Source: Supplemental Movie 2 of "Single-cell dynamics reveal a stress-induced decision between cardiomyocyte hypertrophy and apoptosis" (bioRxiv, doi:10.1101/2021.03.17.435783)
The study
The authors film cultured neonatal rat cardiomyocytes, track single cells automatically, and follow cell size and death markers in the same cells under different drug treatments.

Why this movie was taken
It shows cells given staurosporine (STS), a broad-spectrum kinase inhibitor; the paper's STS experiments use 1 µM, but the number is missing from the movie legend. The comparison is 0.1% DMSO, shown in another movie. Left panel: Hoechst (blue, nuclei) and eGFP (green, lentiviral reporter of cell shape and protein synthesis; its promoter is not cardiomyocyte-specific). Middle: automated outlines of GFP-positive cells, with coloured, numbered nuclei for tracking. Right: annexin V (yellow-orange, apoptosis marker binding the cell membrane) and propidium iodide (PI, magenta, nuclear uptake when the membrane is permeable), with cell outlines overlaid. Widefield, 10× objective, one image per hour for 48 h; no clock is printed. Scale bars 100 µm.

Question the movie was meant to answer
Do cell shape, GFP, nuclei, annexin V and PI signals change during staurosporine treatment, and if so when and in which cells?

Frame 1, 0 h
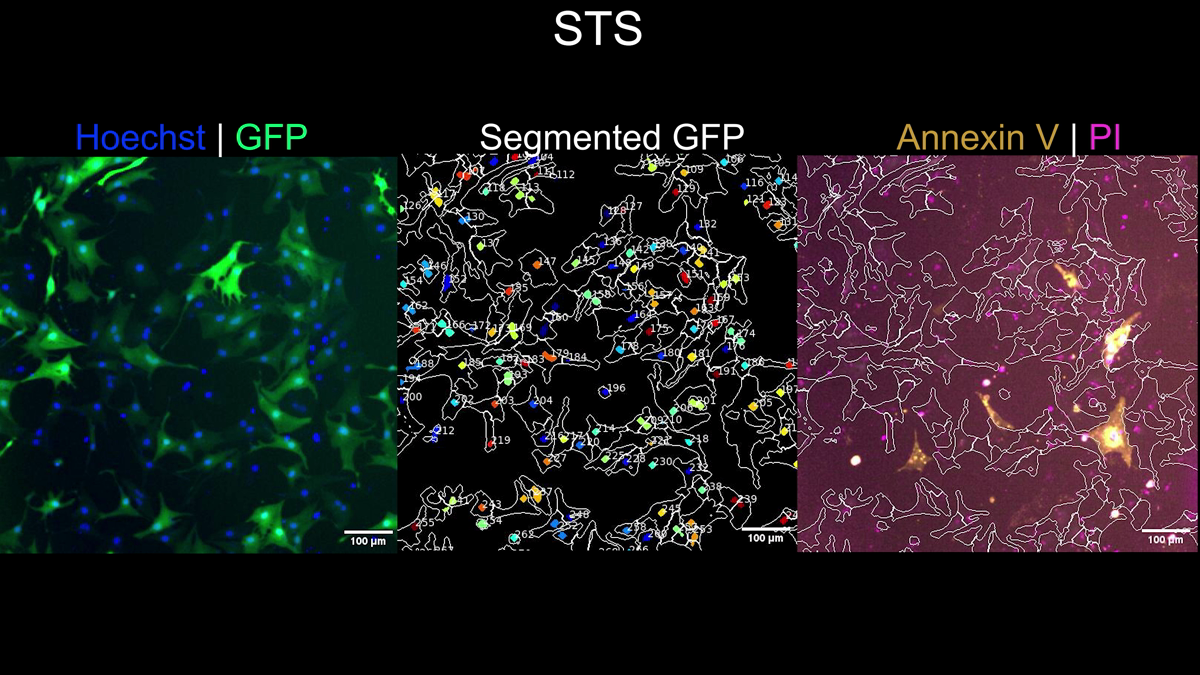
These are neonatal rat cardiomyocytes attached to a flat dish, where adhesions and the actomyosin and sarcomeric cytoskeleton hold them spread. Living cells keep phosphatidylserine on the inner leaflet of the plasma membrane and exclude PI. Annexin V therefore reports phosphatidylserine exposure (or entry into an already leaky cell), while PI reports loss of the membrane barrier. GFP fills the cytoplasm and reflects the balance of synthesis, degradation and leakage. Staurosporine blocks many kinases at once. In other cells this dismantles adhesions and stress fibres and triggers mitochondrial, caspase-driven apoptosis, so shape could change before the death markers do.

At the start, most GFP-positive cells look intact: they are broad, angular and often in contact, with round, evenly stained nuclei. GFP differs widely between cells, and many nuclei sit in little or no GFP, probably because of uneven lentiviral delivery and expression; some may be non-myocytes. A few cells are already strongly annexin V-positive, some still spread, and a few compact bodies carry both markers, so some death predates any visible response, probably from isolation and culture. Several of these lack a GFP outline and so fall outside the tracked population. Faint PI spots are scattered across the field; the weakest may be background or spillover from Hoechst rather than permeable nuclei.

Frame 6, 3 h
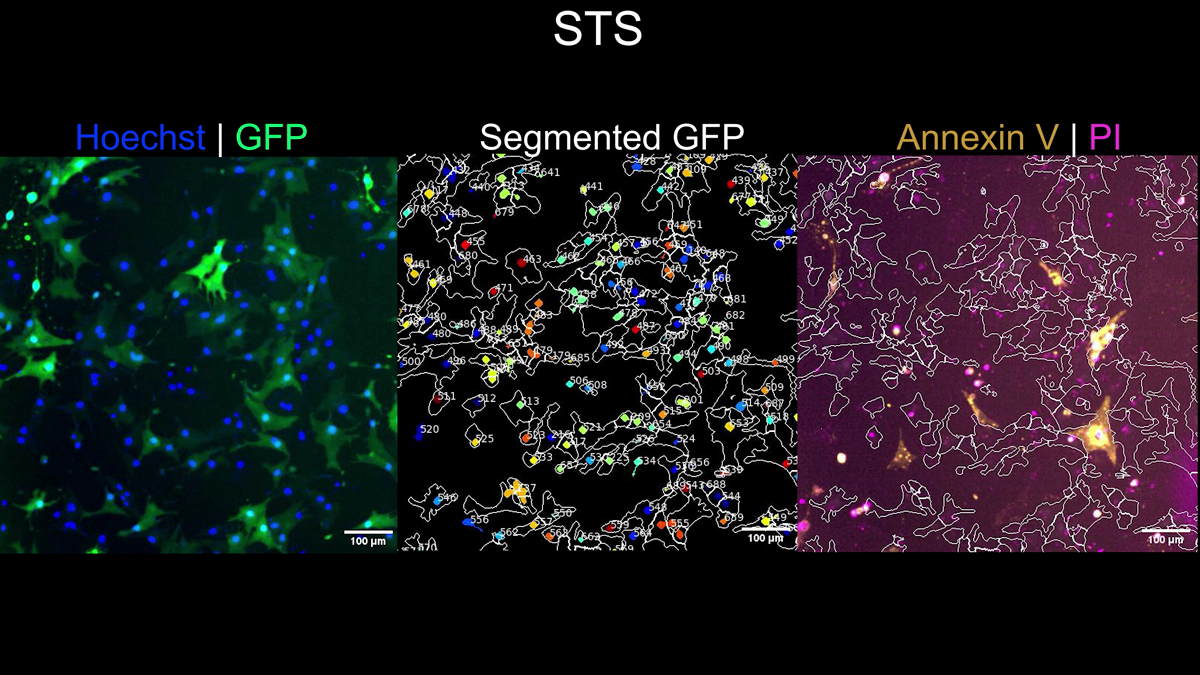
Within the first hour, staurosporine makes cells pull in, and for most of them this happens without any death marker. The outlined area falls by about a fifth by 1 h and then holds nearly steady, and long processes shorten or bead. The clearest case is the brightest GFP cell: its long process becomes a string of beads while its body stays broad and annexin V-negative. Thin processes depend on continuous kinase signalling to adhesions and actin; in breast cancer cells staurosporine removes stress fibres and shrinks focal contacts within 3 h (PMC2717979), so a direct cytoskeletal effect is the likely cause here.

Only the elongated, GFP-bright cells at the upper left go further. They round up by 1–2 h and shed small GFP fragments; faint annexin V appears on the fragments at 2 h and becomes clear along the group at 3 h, with PI in a compact body nearby. Here retraction comes an hour or two before phosphatidylserine exposure.

Elsewhere cells keep their contacts and GFP dims slightly. The spread annexin V-positive cells from 0 h persist, and a few new PI-bright nuclei appear. The widespread renumbering by 1 h accompanies a common shift of the field, so it does not mean that cells were replaced.

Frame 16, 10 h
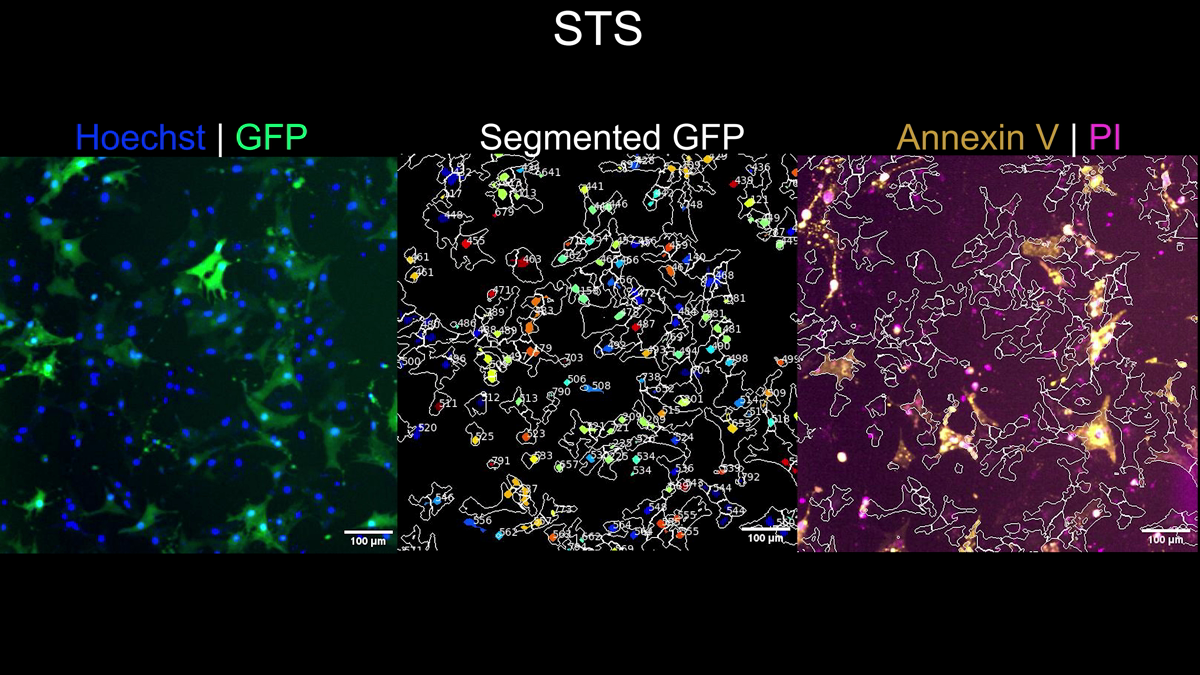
Staurosporine now drives a second, wider wave of death, still one cell at a time. Few new cells turn annexin V-positive until about 6 h, but from 7–8 h positives appear across the field. The delay probably reflects the variable time each cell takes to reach mitochondrial permeabilization and caspase activation, which these markers do not measure.

In the cells that can be followed, phosphatidylserine is exposed before the body collapses. In the lower centre, a cell is evenly but faintly annexin V-positive at 6 h while still spread, with smooth GFP; by 7 h its cytoplasm has broken into GFP beads and annexin V is much brighter. A spread cell at the upper right turns positive at 7 h and is a compact GFP lump by 10 h, and one at the left edge turns positive at 8 h and is still broad at 10 h. Retraction first, as in the early group, is therefore not a rule.

That early upper-left group becomes brighter for annexin V and PI while its rounded bodies lose GFP, probably by leakage through failing membranes. Bright GFP cells at the upper right are similarly replaced by annexin V/PI-positive bodies. Most outlined cells, including the brightest GFP cell, remain spread and largely annexin V-negative.

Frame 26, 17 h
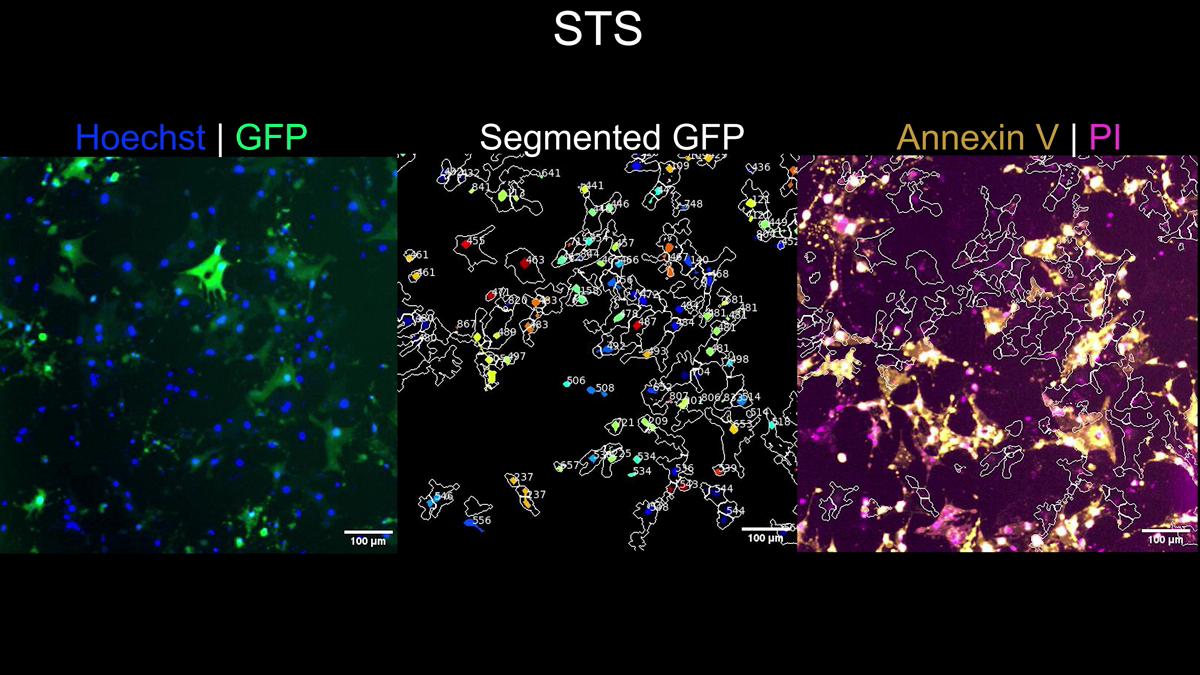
Staurosporine-induced death now spreads steadily through much of the population. The annexin V-positive area roughly doubles, from about 7% of the field at 10 h to 13% at 17 h, with only a modestly larger step around 12–13 h, while the outlined area shrinks by about a third. A gradual climb fits cells reaching apoptotic commitment at scattered times rather than together, although this movie does not show caspase activity.

A cell just below the brightest GFP cell is faintly annexin V-positive and still broad at about 12–13 h, then bright with a strongly marked centre by 14 h. In the left-edge cell that exposed phosphatidylserine at 8 h, GFP breaks into beads by 11 h and fades by 12–13 h as annexin V brightens and PI appears. In both, exposure precedes the main collapse, and in the second the barrier fails hours after exposure.

Many lower-left cells lose their outlines between 13 and 17 h as annexin V, and later patchy PI, spreads there. The number of Hoechst-stained nuclei stays the same, so GFP loss, shrinkage and fragmentation explain the missing outlines better than detachment. The tracked population is therefore increasingly weighted toward survivors: the brightest GFP cell and many central neighbours remain spread and largely annexin V-negative.

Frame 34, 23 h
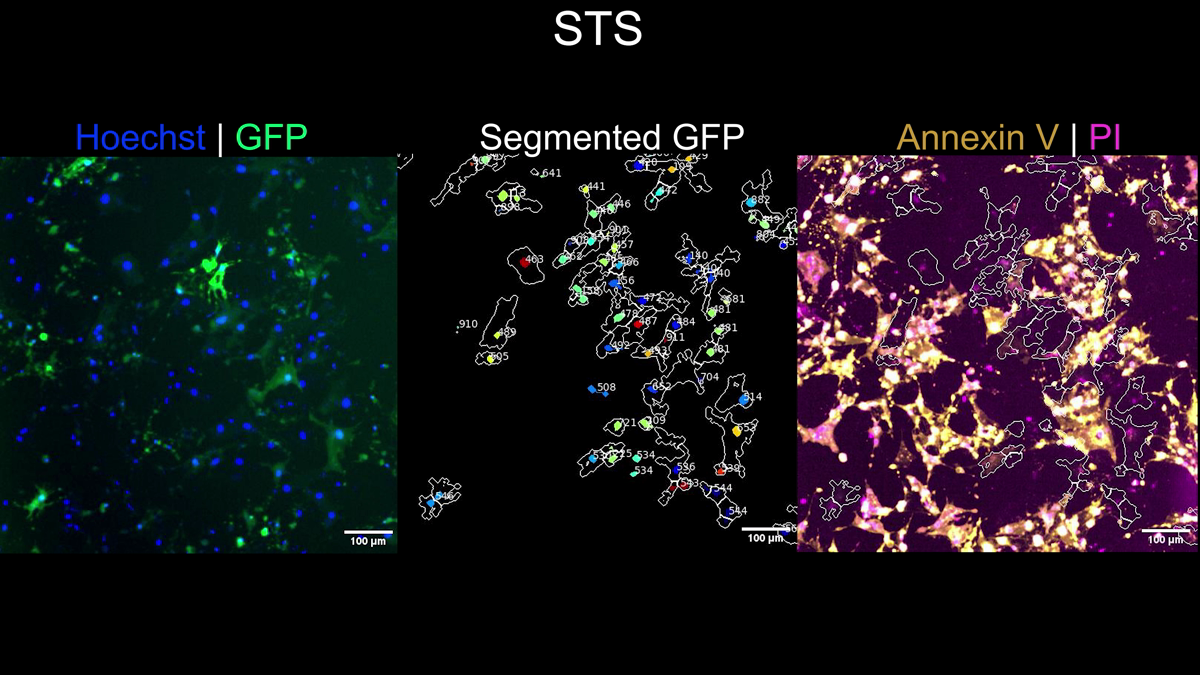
Staurosporine now overcomes many cells that had held out, and the brightest GFP cell is finally among those collapsing. It stays broad to about 20–21 h, pulls in its edges by 22 h with annexin V still at baseline, and by 23 h has broken into bright lobes with thin processes. Annexin V is still weak there at 23 h but already about three times baseline, so retraction leads exposure by only about an hour. Retained GFP suggests that the membrane has not yet leaked much. It holds more than one nucleus and its outline is split, so it may be two cells.

In the left-central group, annexin V and PI rise together from about 20 h, cell after cell, and most outlines drop out by 22–23 h. A broad left-edge cell with little GFP is negative at 21 h and positive for both at 22 h. Its barrier probably fails soon after phosphatidylserine exposure, or so early that annexin V reaches the inner leaflet; hourly images cannot separate these.

Hoechst-stained nuclei are becoming smaller across the field, consistent with condensation in dying cells. The lower-left network changes little, as its cells were already positive. A rounded outlined cell left of the brightest one and much of the central column remain largely annexin V-negative, so sensitivity still varies widely.

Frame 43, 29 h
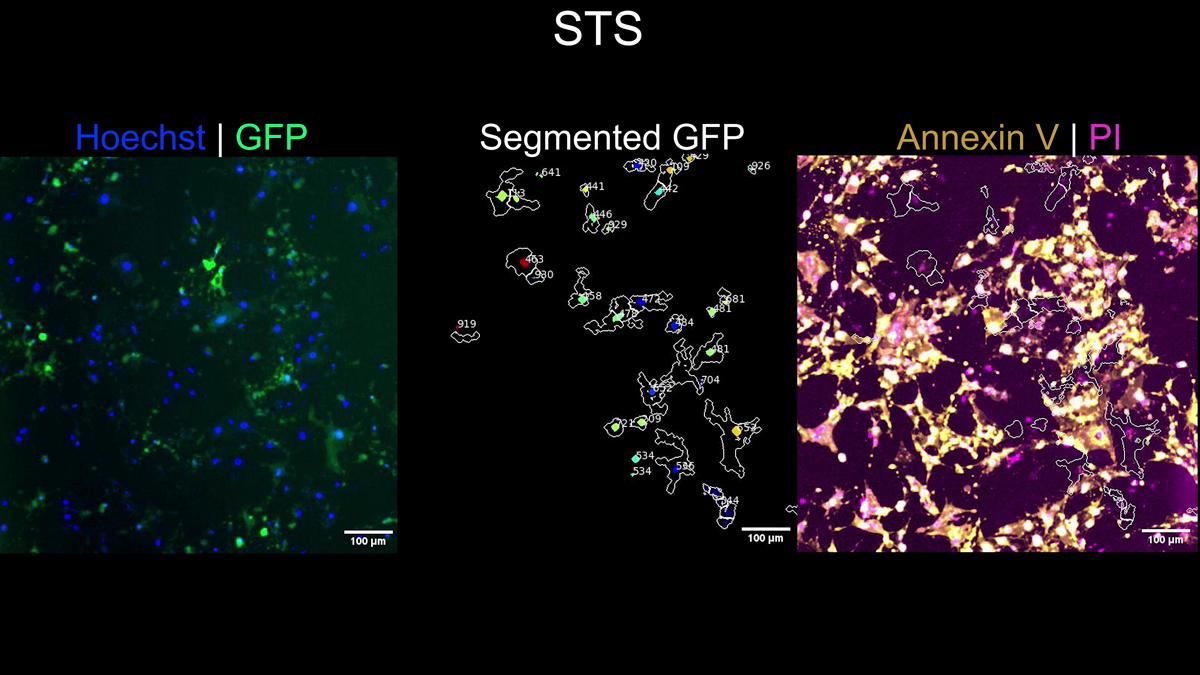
Staurosporine now claims much of the surviving central column, without any sudden jump: the annexin V-positive area climbs gradually from about 20% to 24% of the field. The brightest GFP cell, weakly annexin V-positive as it broke into lobes at 23 h, is clearly positive at 24 h and intense by 25–26 h, so exposure follows its collapse within about an hour and then builds. Its GFP drops by about a third between 24 and 25 h, probably as some fragments leak, and then nearly levels off.

That cell loses its outline despite visible GFP, so missing outlines need not mean GFP loss and may also reflect fragmentation, failed nuclear tracking or exclusion of marker-positive cells.

The upper-right group turns annexin V-positive one cell after another from about 24 h to 28 h, with PI following. A broad cell right of centre breaks into GFP beads by 29 h while its area is still largely free of annexin V. Here fragmentation comes before obvious exposure, the reverse of several earlier cells and consistent with cytoskeletal collapse leading.

The rounded cell left of the brightest one, a broad cell just below the brightest and a broad lower-right cell remain largely annexin V-negative, so some cells still resist or die later.

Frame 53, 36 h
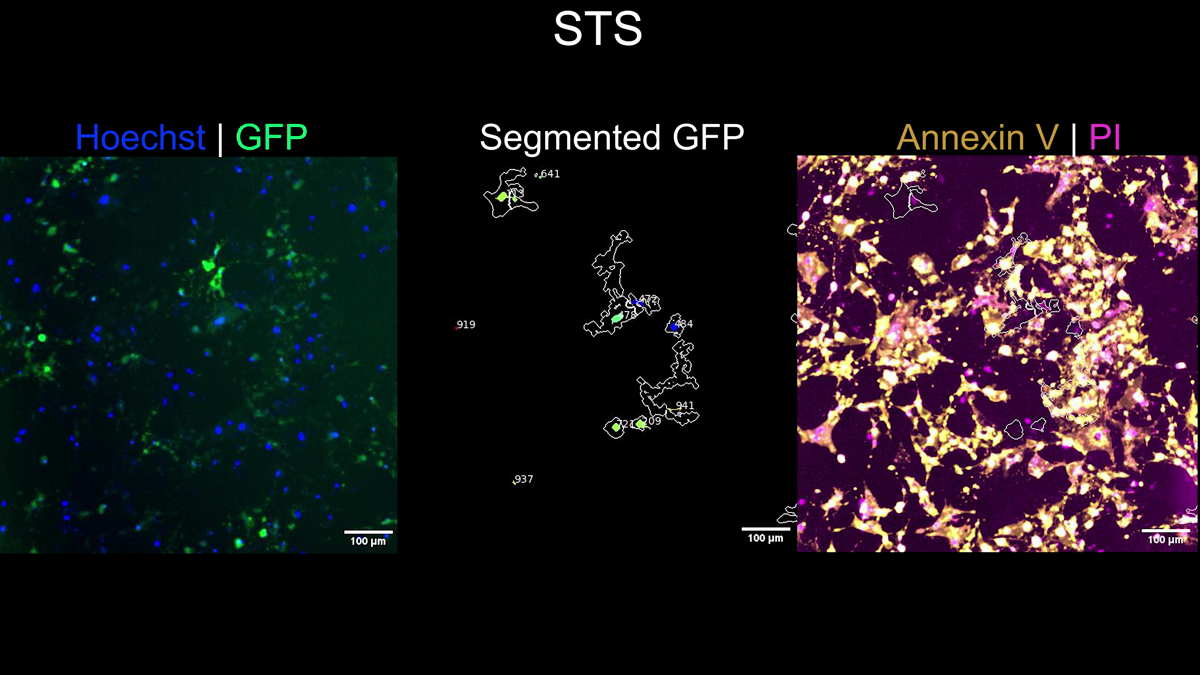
Staurosporine is now killing the remaining holdouts one by one, while most of the field, already annexin V-positive, changes little. The rounded cell left of the brightest GFP cell is intact at 29 h. At 30 h its outline shrinks, its GFP gathers into patches and annexin V appears, all in the same image; by 31 h its GFP is gone and its nucleus has shrunk to less than half its former area. Collapse, exposure, leakage and nuclear condensation thus fit within about two hours.

The broad cell right of centre that had beaded loses its GFP by 31 h as annexin V and PI appear there. The broad lower-right cell keeps its spread shape and GFP until 32 h. Both GFP and outline vanish by 33 h as PI fills its nucleus and weaker annexin V covers the same area. Such abrupt loss without beading suggests that its membrane fails and soluble GFP leaks out, perhaps by secondary necrosis, rather than that the cell retracts first.

At 36 h, outlines that return around the brightest cell and lower down the central column enclose annexin V-positive remnants, so they do not show recovery, and they argue against systematic exclusion of marker-positive cells. A broad cell just below the brightest one, an upper-left pair and two dim lower-central cells remain largely annexin V-negative.

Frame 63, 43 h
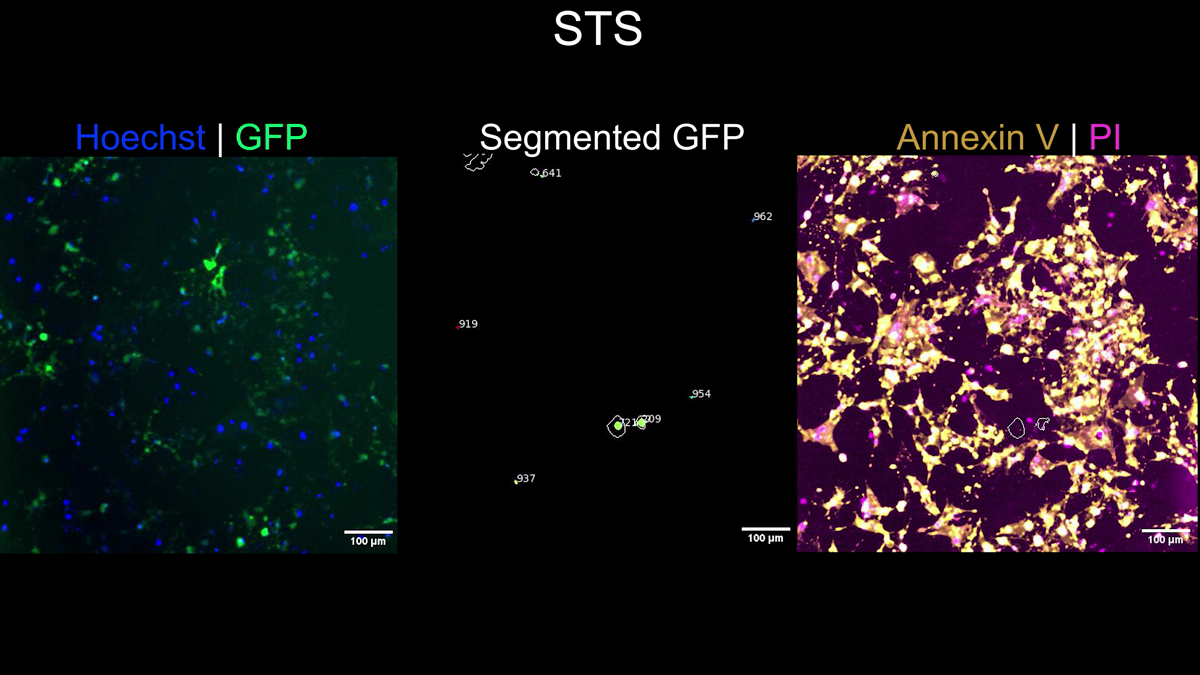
Staurosporine now takes two of the last three holdout groups, while the rest of the field has nearly reached its endpoint. The broad cell just below the brightest one keeps smooth GFP to 37 h, breaks into GFP beads at 38 h while its area is still mostly annexin V-negative, and has lost its outline by 40 h as annexin V and PI close over it. The upper-left pair stays spread and largely annexin V-negative to 38 h, and its outline narrows at 39 h. At about 40 h the outline disappears as annexin V and PI appear together over the same cells and the larger nucleus shrinks. In both, shape fails an hour or two before the death markers, probably from late adhesion and cytoskeletal failure. In the pair, the membrane barrier then fails within about an hour of phosphatidylserine exposure, or annexin V enters already leaky cells.

The two dim lower-central cells keep their outlines and remain largely annexin V-negative, so a little resistance persists; they could be non-myocytes.

The brightest GFP cell's remnant keeps most of the GFP it had after its partial loss at 25 h, so GFP persistence does not indicate viability; the protein may be trapped in incompletely leaky fragments. Outlines flickering over the dead central column, and new numbers on tiny objects, show neither recovery nor new cells.

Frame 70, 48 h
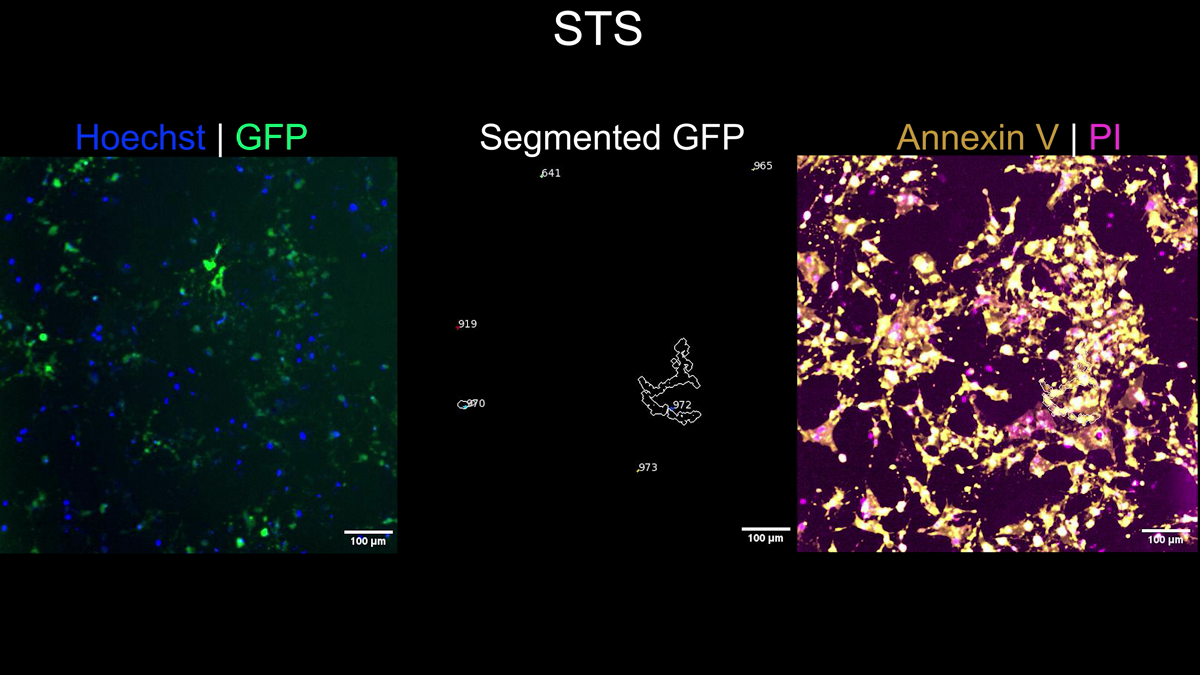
Staurosporine finally kills the last visible holdouts, the two dim lower-central cells, while the rest of the field stays at its endpoint. They keep their outlines and remain largely annexin V-negative to about 45 h. At 46 h both outlines become narrow and ragged. By 47 h both are gone, as a broad patch of annexin V and PI appears over the same place and their nuclei become smaller.

The patch extends well beyond the outlines, which had enclosed only the GFP-bright area around each nucleus: these cells, or GFP-poor neighbours, were probably still spread. The narrowing may then reflect GFP leaking below threshold rather than true retraction, with barrier failure and annexin V binding close together, as in secondary necrosis or late apoptosis.

The new outline over the central column encloses dead material. Hoechst-stained nuclei and annexin V-positive remnants stay attached, so death did not clear the dish, but the typical nucleus now covers only about two thirds of its starting area, consistent with condensation.

